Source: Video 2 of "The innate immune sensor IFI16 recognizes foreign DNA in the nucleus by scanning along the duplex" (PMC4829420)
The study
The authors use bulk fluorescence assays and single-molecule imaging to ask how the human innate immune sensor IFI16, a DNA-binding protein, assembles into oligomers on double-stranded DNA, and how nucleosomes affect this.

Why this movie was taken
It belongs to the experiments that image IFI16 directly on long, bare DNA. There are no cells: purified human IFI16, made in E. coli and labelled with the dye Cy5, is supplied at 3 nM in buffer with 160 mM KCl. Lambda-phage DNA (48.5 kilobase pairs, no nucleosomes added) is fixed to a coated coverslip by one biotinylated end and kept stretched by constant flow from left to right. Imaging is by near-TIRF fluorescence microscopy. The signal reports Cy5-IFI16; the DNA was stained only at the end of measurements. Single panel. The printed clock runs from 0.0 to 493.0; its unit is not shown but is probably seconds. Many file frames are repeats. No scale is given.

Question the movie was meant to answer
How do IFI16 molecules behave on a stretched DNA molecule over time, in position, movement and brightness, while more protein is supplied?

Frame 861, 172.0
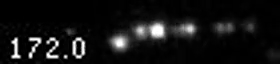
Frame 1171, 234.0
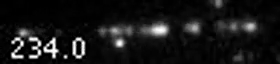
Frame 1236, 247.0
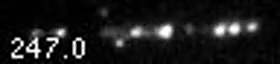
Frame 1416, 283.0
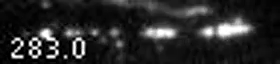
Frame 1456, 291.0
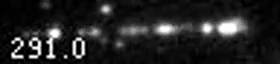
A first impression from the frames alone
Many of the brightest IFI16 bodies arrive whole, although only 3 nM protein is supplied. Seen: compact bright bodies appear between consecutive views with no matching loss from their neighbours (examples at 172, 247, 265, 307, 373). Similar bodies appear on glass off the DNA line. Known: IFI16 is usually described as assembling cooperatively on long DNA, through pyrin contacts between bound copies. Inference: at nanomolar concentration some IFI16 is already multimeric in solution, or is released from upstream surfaces or other DNAs, so part of cluster growth here is capture of assembled bodies rather than nucleation and stepwise addition on this duplex.

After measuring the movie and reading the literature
Some bright IFI16 spots land ready-made
In one movie, six bright spots of the DNA sensor IFI16 appear in single clock ticks on the line of a stretched DNA without being taken from neighbours; three of the six move like DNA-bound bodies, three sit almost as still as spots stuck to glass, and what the bodies are made of is untested.

What would prove preformed IFI16 multimers is missing: dye counting, clarified or size-selected protein, a pyrin mutant, and a second long 3 nM movie. None can be obtained from these files; Videos 1 and 3 are not comparable.

The observation itself holds. In this one movie of one DNA, six of six inspected brightenings (172, 247, 265, 307, 310, 373) are one-tick gains of 22-53 thousand units, about 6-12 times the usual tick-to-tick change. For the main ones, an 80-pixel window gains as much as the spot itself, so the signal did not slide in from neighbours. This is not the rule for every brightening: 15 of 36 detected upward steps are not net gains, so redistribution along DNA is also common.

Bodies away from the DNA behave alike: six of six measured glass spots are at full brightness in their first frame. They were not built on this duplex. That makes arrival of already bright bodies the simplest reading.

The claim must be narrowed in three ways. First, position. Only three of six on-line bodies (172, 247, 265; x jitter 0.68-1.36 px) move clearly more than glass spots (0.19-0.26). Those at 307, 310 and 373 (0.19-0.50) may be stuck to glass under the line, though DNA near its tether also moves little. Large landings are denser on the line (9 versus 2.2 expected; Poisson P 0.0005), but three of the nine were not inspected, and with only the six inspected the hand-calculated binomial P is about 0.06. Second, size. One glass body fades through most of its signal without a dominant step, as many dyes would. Four of six instead end in one large drop, which could be detachment or, for the dimmest, bleaching of few dyes. The supposed single molecule of Video 1 fades slowly too. A size of about ten copies comes from the paper's scale, not from my data. Third, cause. Soluble oligomers, ordinary aggregates and material shed upstream are not separated; a bright strand crossing at clock 283 shows that coated DNA can drift through.

The source paper plots what looks like this record in Fig 2C, with abrupt streak onsets, although its time axis matches only after stretching. Its text credits individual molecules. The nearest other work opened, on AIM2, shows cluster growth by protein contact without DNA binding, and the isolated IFI16 pyrin domain assembles without DNA. What is left as new is small: a measurement that some IFI16 brightenings on DNA are whole arrivals, a warning for anyone fitting cluster growth as one-molecule additions. A DNA-independent IFI16 assembly route is possible but untested.

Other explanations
(1) Sliding or merging from neighbours: against, wide gain equals local gain for the main events; about 4%. It does explain some other brightenings (15 of 36 upward steps are not net gains). (2) Many rapid single additions within one tick: not resolvable at one frame per tick; the same jumps occur on glass; about 6%. (3) Focus, gain or z-motion: neighbours do not change at the same tick, and the one blurred frame, 182, affects all spots; a body on this tether dropping into the illuminated layer is not fully excluded; about 6%. (4) Glass landing under the DNA line: about 2 expected on the line by chance; likely for 307 and 310, possible for 373 (x jitter 0.19-0.50 px), less likely for 172, 247 and 265 (0.68-1.36 px). DNA near its tether also moves little, so 307 and 310 cannot be assigned. Residual for the three mobile events: about 9%. (5) Among capture readings: aggregate or shed material versus specific soluble oligomer is undecided; a bright strand crosses the field at clock 283, so detached coated DNA is a possible source.

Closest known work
Nearest: PMC4829420 (source, opened): same kind of record plotted in Fig 2C; growth credited to individual molecules and 1D scanning. What is left as new is only the measurement that some brightenings are one-tick net gains, in one movie. PMC10693601 (AIM2 single molecule, passages read): clusters grow by incoming AIM2 on DNA beside a cluster or through AIM2-AIM2 contact without DNA binding; dialysis and concentration were avoided to reduce oligomerization and precipitate was removed. Same protein family and DNA-independent addition; differs in protein, and whole-body landing was not described in the passages read. PMC12705702 (passages read): isolated IFI16 pyrin domain assembles into filaments by itself; not full-length at 3 nM. PMC6650555 (passages read): long-term IFI16 over-expression in cells can aggregate without DNA substrates. PMC10359621 (passages read): micromolar IFI16 droplets nucleated by DNA. PMC10085679 (passages read): length-dependent oligomerization on dsDNA. PMC3890864 (Morrone 2014, the preparation): not available, so its solution-state data were not checked.

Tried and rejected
Single-dye calibration from bleaching steps: no small discrete steps resolvable above noise of about 230-380 units. Slow fading as proof of many dyes: weakened, since Video 1's spot also fades slowly and four of six glass bodies end in one large drop. Wide-centroid mobility drifted to neighbours; redone in a check, where y fits of clipped blobs and fits at 340 and 373 remain unreliable. First off-line search was too permissive (751 candidates). The lower-threshold on-line list of a check (33 net on, 23 off) mixes in moving DNA spots and is not used for the rate. Candidate 282 was no step (+3.9, noise 5.3). My earlier claims that the bodies vanish at 35-60% of their signal and that glass bodies fade without a large step were wrong and are corrected here.

